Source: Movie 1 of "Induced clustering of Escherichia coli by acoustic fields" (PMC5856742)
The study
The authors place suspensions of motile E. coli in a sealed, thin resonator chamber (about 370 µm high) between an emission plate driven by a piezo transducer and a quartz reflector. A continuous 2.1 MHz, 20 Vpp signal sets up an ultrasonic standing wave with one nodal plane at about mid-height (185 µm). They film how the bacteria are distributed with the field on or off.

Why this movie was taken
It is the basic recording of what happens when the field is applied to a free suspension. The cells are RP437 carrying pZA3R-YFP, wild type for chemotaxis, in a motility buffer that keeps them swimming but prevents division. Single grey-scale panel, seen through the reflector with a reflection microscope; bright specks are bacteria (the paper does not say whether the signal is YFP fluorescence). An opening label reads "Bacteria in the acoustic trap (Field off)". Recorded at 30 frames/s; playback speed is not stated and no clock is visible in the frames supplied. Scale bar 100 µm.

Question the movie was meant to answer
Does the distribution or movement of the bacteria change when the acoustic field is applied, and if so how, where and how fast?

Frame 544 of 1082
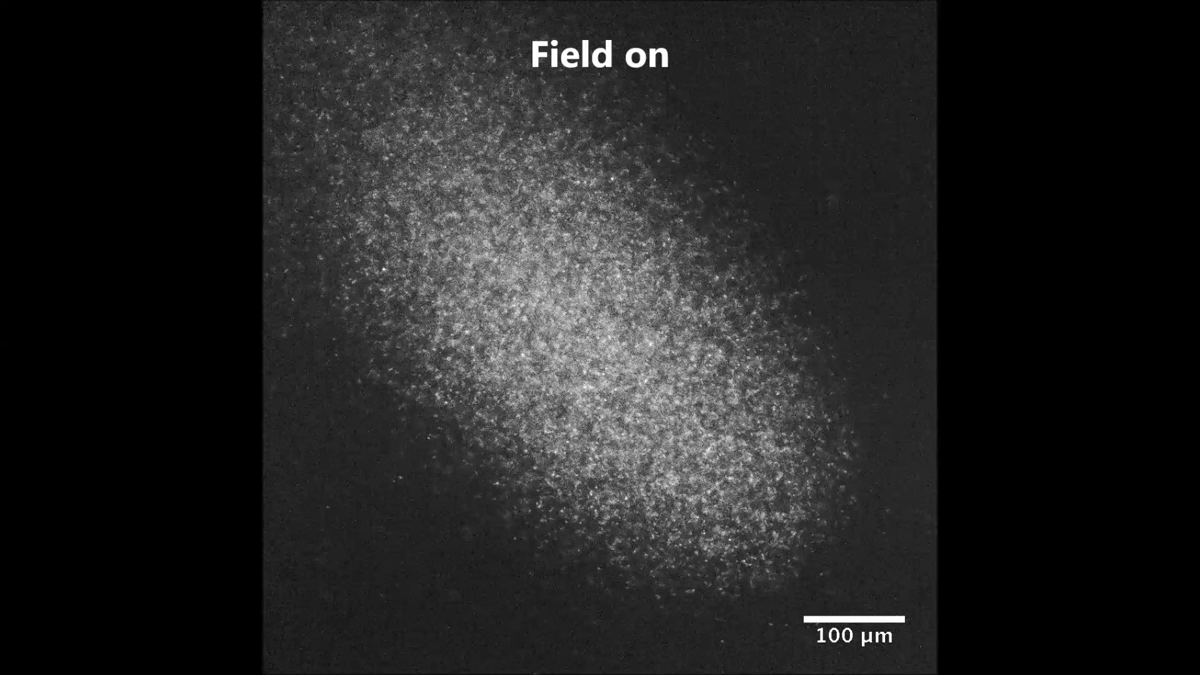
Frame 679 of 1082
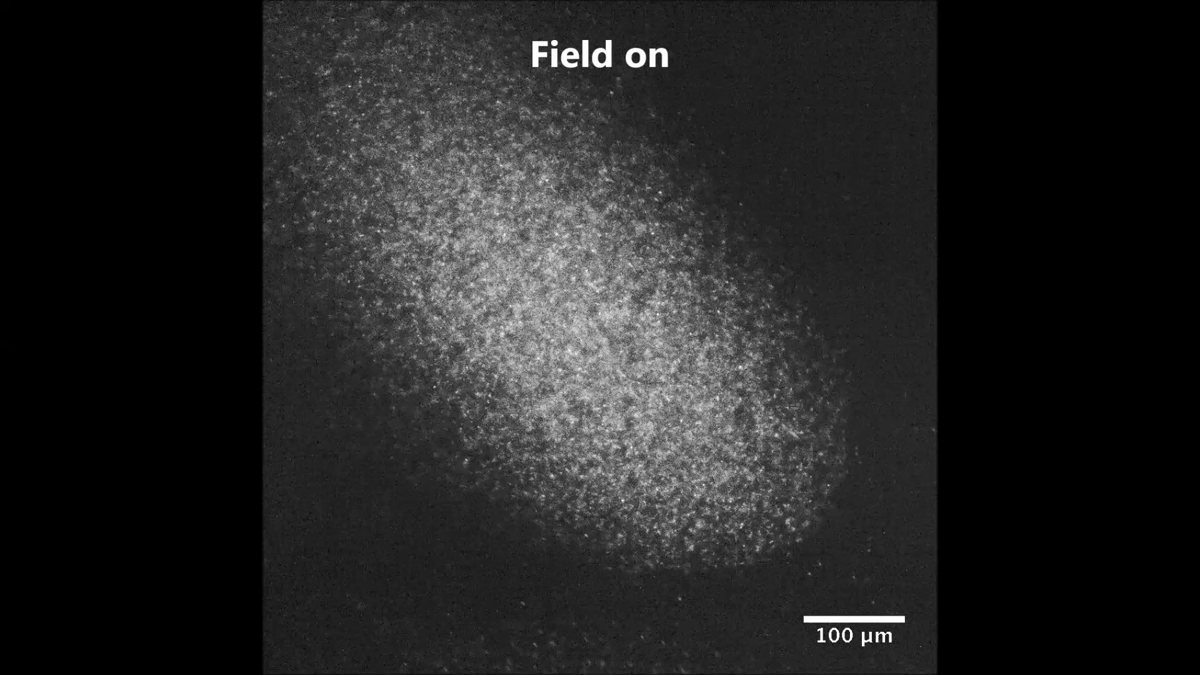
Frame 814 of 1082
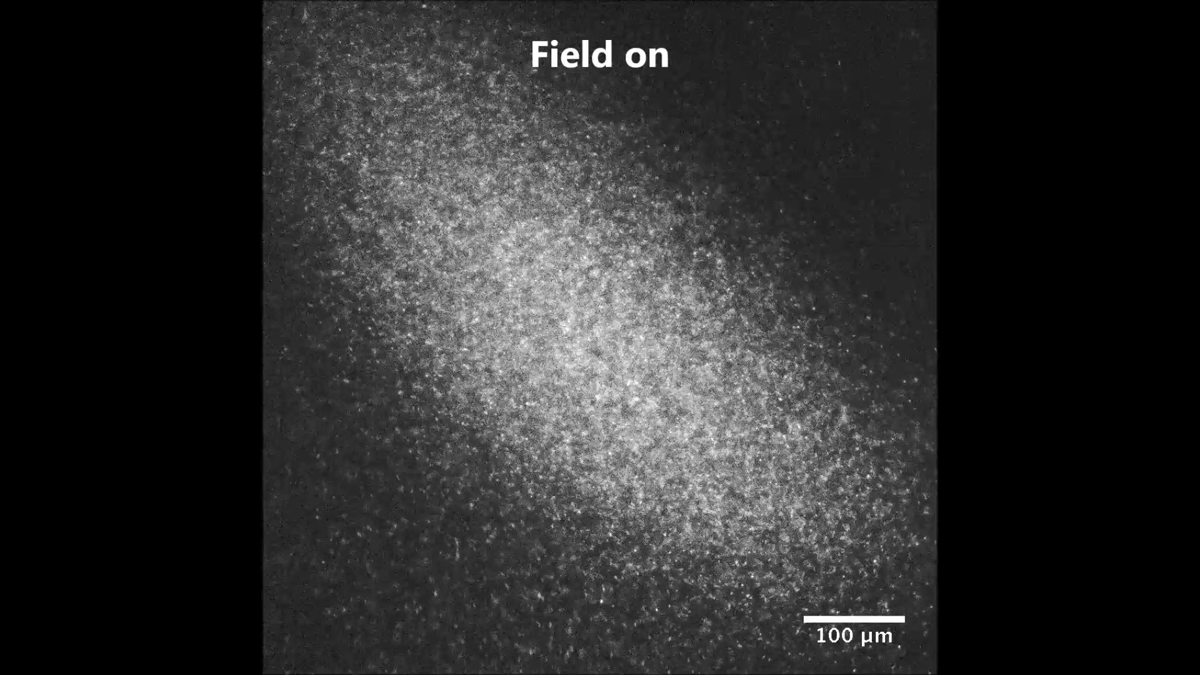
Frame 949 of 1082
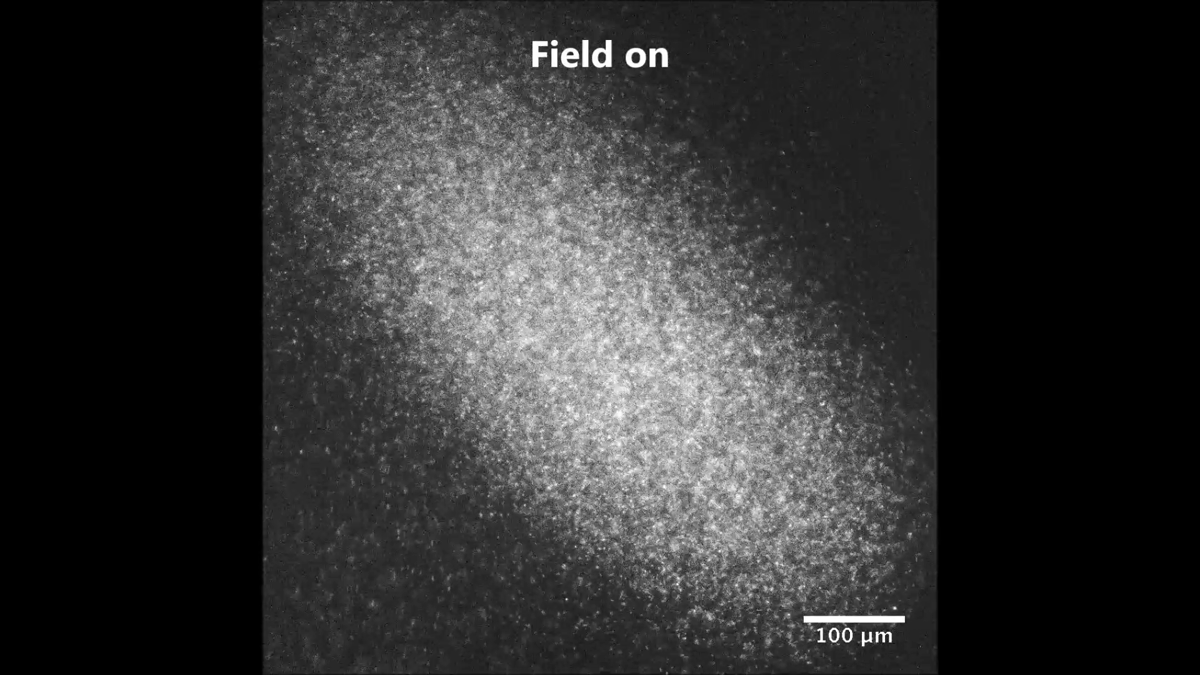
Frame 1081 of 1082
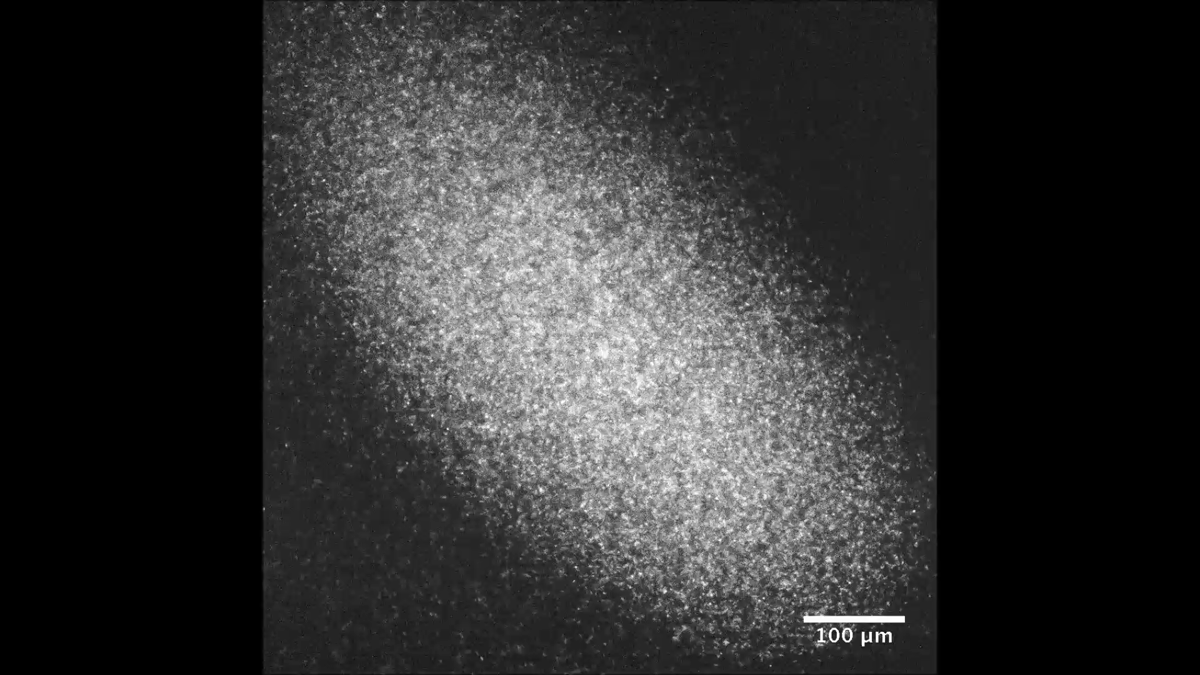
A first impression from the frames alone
A distinct front of new bacteria invades the emptied zone and joins the cloud after the rim stream speeds up. Seen: a sparse group with a fairly definite leading boundary is separated from the cloud by a dark gap at frame 710 and has merged by 741–772. Measured earlier: the front travels near 200 µm/s and the rim stream rises from about 100 to 130–190 µm/s beforehand. That is too fast for swimming alone. Inference: flow delivers a parcel of cells, possibly from a neighbouring trap that lost its hold or from outside the acoustic beam. A sudden delivery after several seconds of stable trapping is not explained by a constant drive.

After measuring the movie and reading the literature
A late second wave of bacteria feeds cluster
In one recording, about 19 s after the "Field on" label, the current around a trapped cloud of bacteria speeds up and turns near its lower edge, and a sharply bounded new batch of bacteria flows in and raises the cell signal in view by about two thirds.

Two things could not be tested: what changed the flow, and where the cells came from. There is no drive log and no wider view, and this is one event in the only movie that shows a cluster forming.

The observation holds. Specks enter from the bottom edge at about frame 671-679, stay separated from the cloud by a dark gap until about 709-715, then merge. No cut marks the moment, and the core and sides stay put. The signal, flat for 280 frames, rises by about 65%.

The cells are carried. The front advances at 158-178 µm/s in the two bands clear of the cloud, close to the speed of the cells in it. Before the field the same bacteria swam at about 17 µm/s, which also supports real-time playback.

The dark zone was never still: rare cells already streamed through all five boxes examined. The rim had been speeding up for many seconds. On top of this came a quicker change. At the right, speed was flat at about 90-116 µm/s until frame 641 and reached about 185 by frame 695, and at the lower right the flow turned from 138° to 89° before the front got there. So the first reader's "speeds up beforehand" is right, though the late bins hold few tracks. Against a general re-routing, the far lower left kept its direction until the cells arrived, and the top right turned only slightly. The cloud's blunt end drew back 16-28 µm in three of four bands, which is suggestive only.

The best account is a field-driven circulation that strengthened and shifted until it drew on fluid that still held cells. A neighbouring cluster as source cannot be excluded. The quick step makes an unlogged adjustment nearly as likely as spontaneous evolution, so "not explained by a constant drive" is neither shown nor refuted.

The other movies begin with clusters formed and cannot test recurrence; Movie 3 shows similar rim streaming.

The paper does not describe the influx, yet Fig. 3 plots a step at about 113-118 s that my radial map of this movie matches by eye at about frame 700. Fig. 3's axis then runs about five times slower than the movie. The text links recirculation to collective motion; isolated cells moving just as fast make flow the simpler reading outside the cloud. Streaming that feeds acoustic traps is known.

Verdict: real, flow-carried, plotted but unremarked; mainly a caution about the growth curve and its clock.

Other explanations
1. Operator retuning, plate disturbance or leak: 0.4. For: speed in the two right-hand boxes is flat for about 7 s and then rises within about 2 s; authors say the trap is sensitive to the slightest plate change and searched by hand for the hot spot. Against: rim and bottom strip were already ramping; cloud not displaced; no cut.
2. Dispersed neighbouring cluster as the source (first reader): 0.2, compatible with the main account. For: several clusters can form. Against: supply is dilute and lasts over 250 frames. Source not seen.
3. Steady or strengthening flow whose depleted fluid simply ran out, no re-routing: 0.3. For: flow pre-exists; far bottom left unturned until arrival. Against: turn ahead of the front in two boxes.
4. Cells rising into focus: 0.05 as main cause. Against: a lateral edge moving at the speed of in-focus specks.
5. Swarming, the paper's reading of the recirculation: 0.03 for this front. Against: isolated cells move at 90-232 µm/s against 17 µm/s swimming.
6. Stage shift or edit: under 0.02.
These overlap and do not sum to 1.

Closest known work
PMC5856742 (source, opened): the step is in Fig. 3, uncommented.
PMC8398087 (review, opened, passages) is the nearest outside result: submicron particles at high concentration are continuously enriched by localised streaming vortices in a half-wave capillary trap, and E. coli was trapped in that type of device. Same: streaming feeds an acoustic trap. Differs: capillary trap, inert particles for the enrichment, and no delayed sharp influx in the passages read.
PMC4792924 (opened, passages): Janus swimmers in an acoustic trap, no streaming detected at 0-3 Vpp. Differs: here, at 20 Vpp, flow dominates outside the cloud.
PMC7618165 (opened, passages): streaming in a temperature gradient; its abstract gives 15 times ordinary streaming. A possible driver, untested here.
PMC6952793, PMC7618173: seen in search only.
Left as new: only the delayed, sharp second influx with its measured flow change, in one movie.

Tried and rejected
My own first reading that the speed-up was only a long smooth ramp: a check shows a faster step in the two right-hand boxes. Static-pattern registration for stage drift (pinned by sensor or compression pattern). PIV in the near-empty zone (locked to zero; replaced by spot-displacement histograms and four-point tracks). Front speed in x 240-340 (cloud halo). Movie 3's opening rise as a second surge (looks like a whole-frame brightness change). Eight literature searches gave no report of a delayed sharp influx into an acoustic bacterial trap; title and abstract search only.

